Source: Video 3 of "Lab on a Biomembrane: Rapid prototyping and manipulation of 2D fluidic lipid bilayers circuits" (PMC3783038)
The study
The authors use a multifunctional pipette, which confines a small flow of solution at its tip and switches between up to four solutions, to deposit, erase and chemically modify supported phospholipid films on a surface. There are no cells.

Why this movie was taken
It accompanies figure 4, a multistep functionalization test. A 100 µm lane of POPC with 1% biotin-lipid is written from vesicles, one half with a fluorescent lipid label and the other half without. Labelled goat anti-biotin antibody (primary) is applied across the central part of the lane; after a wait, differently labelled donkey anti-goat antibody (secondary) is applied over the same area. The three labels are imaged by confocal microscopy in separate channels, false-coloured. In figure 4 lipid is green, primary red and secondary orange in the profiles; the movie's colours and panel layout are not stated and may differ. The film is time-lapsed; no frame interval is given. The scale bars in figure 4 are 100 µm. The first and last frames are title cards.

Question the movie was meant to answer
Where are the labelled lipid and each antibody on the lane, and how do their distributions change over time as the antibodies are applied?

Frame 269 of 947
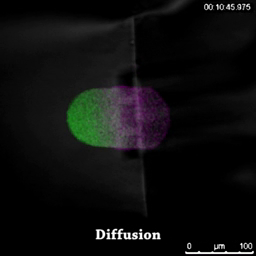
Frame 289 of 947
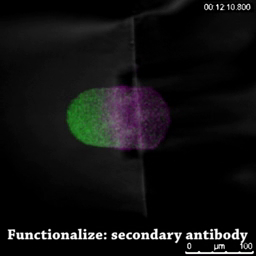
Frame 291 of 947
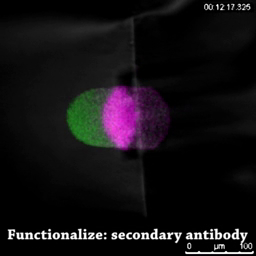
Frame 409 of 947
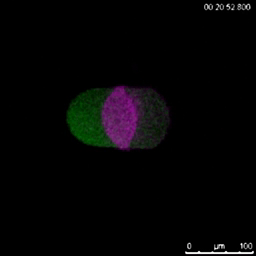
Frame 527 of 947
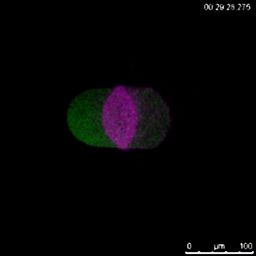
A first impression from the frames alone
Antibody layer switches from spreading with lipid to immobile after the secondary step. Seen: after the primary step, antibody spreads both ways for about ten minutes (roughly 1 µm²/s by my estimate). After the pool at 12:17 clears, a sharp lens about 50 by 90 µm holds its outline until past 36 min, putting its mobility at least a hundredfold lower. Known: bivalent antibody can crosslink bound proteins into slow networks. Inference: the secondary gels the primary into a multiply anchored layer. The second run supports this, because a lens is held there once a second delivery follows the first by about 20 s. Adhesion to the support remains possible, since the lens tips reach past the lane edges onto bare surface. The background describes the antibody steps but not this arrest.

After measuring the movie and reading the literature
Second antibody locks the first in place
A first antibody drifts along a fluid lipid strip until a second antibody that grips it is added, after which a sharp lens-shaped patch stays put for over 20 minutes, as the authors themselves report and explain.

The mechanism cannot be settled from this film: it has no Fab secondary, no secondary alone and no antibody photobleaching. The arrest can be measured.

A primary antibody bound to biotin-lipid should ride on a fluid bilayer, and in lane 1 it does. Its lens/rest ratio falls from 8.7 to 2.1 by frame 285, with total signal nearly constant from frame 187. Fits give 0.5-1.0 µm²/s, near the first reader's estimate. The fit slows with time, and a static fraction of 5-10% or 35-45%, depending on start frame, improves it. Some primary may thus be slow already.

After the secondary pool clears, a lens about 56 by 92 µm remains. Its fitted edges move about a pixel from frame 325 to 613 and do not broaden. In 2 of 2 lanes the best fit afterwards is no diffusion, and 0.01 µm²/s at least doubles the end-frame residual. The reader's hundredfold drop is roughly right for lane 1, the only lane where primary was watched spreading first. In lane 2 the secondary follows within about 15 seconds. Lipid label still reaches the far half, so the bilayer is not frozen.

Two cautions apply. Lens brightness doubles at delivery, which the paper attributes to cross-talk; arrest of the primary therefore rests on the separate channels of Fig. 4. The tips overhang the lane by a few µm, but primary was there before the secondary, which suggests minor sticking rather than the cause.

The best explanation is crosslinking of lipid-bound primary by bivalent secondary. Timing, lipid passage and capture favour it; adhesion is not excluded, and a gel or threshold is untested.

This is the paper's own result. The text states that diffusion of both antibodies is arrested. The Fig. 4 legend names crosslinking and 'locking the primary antibodies in place'. Figs S14 and S15 plot both runs, including the no-delay run used as support. The background omitted this. The other three movies show no antibody step in sampled frames. The closest other paper opened, on secondary-induced clustering of CD47 and CD59, is only a related case.

Verdict: the observation is real and the interpretation is the authors' own, with its mechanism inferred. Only a mobility bound is added.

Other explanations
1. Adhesion of antibody to glass or film defects: about 12% as main cause. For: overhanging tips, already carrying primary before the secondary. Against: most primary inside the lane was mobile; lipid passes. 
2. Lens is mainly fixed secondary seen through cross-talk while primary stays mobile: about 3%. For: abrupt doubling at delivery. Against: Fig. S15a primary ratio climbs afterwards; in the no-delay run it falls only 16%. 
3. Primary self-arrests through its own two sites: about 5%, more likely a contributor. For: falling D and fitted static fraction (5-10% or 35-45% by start frame); the authors' POPC film itself has only about 72% mobile lipid by photobleaching. Against: ratio still falling at frame 285. 
4. Repeated or spliced frames: excluded for the measured interval; near-duplicates only at 633-639 and 921, in fades.

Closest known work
PMC3783038 (source, opened): same experiment, observation and proposed mechanism. Left as new: only a numerical bound on mobility, not found in the parts I read. PMC11992563 (opened at matching passages): secondary IgG crosslinks primary-labelled CD47 and CD59 on red cells into stable clusters; same kind of crosslinking, but nanoscale clusters in cells rather than a large fixed patch. PMC9316181 (not opened, listing only): avidin proteins on biotinylated supported bilayers.

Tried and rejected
Lipid D as a positive control in lane 2 gave 5.7-8.6 µm²/s, rising with time, and for the first interval (719 to 753) the fit was worse than no diffusion; the paper reports 3.63 for its diffusion experiment. Energy transfer in the lens and my interpolation across it make this unreliable, so the pre-secondary antibody is the working control instead. Lane 2 left edge widths of 7-10 px reflect a sloping plateau. Separating primary from secondary by colour failed: red minus blue is near zero except in the pools (frames 291, 669). Capture is not visible as a rise in absolute lens signal here, only as a rising lens/rest ratio (about 5.3 at frame 347 to 6.8 at 613), and that ratio may include unequal fading and cross-talk.

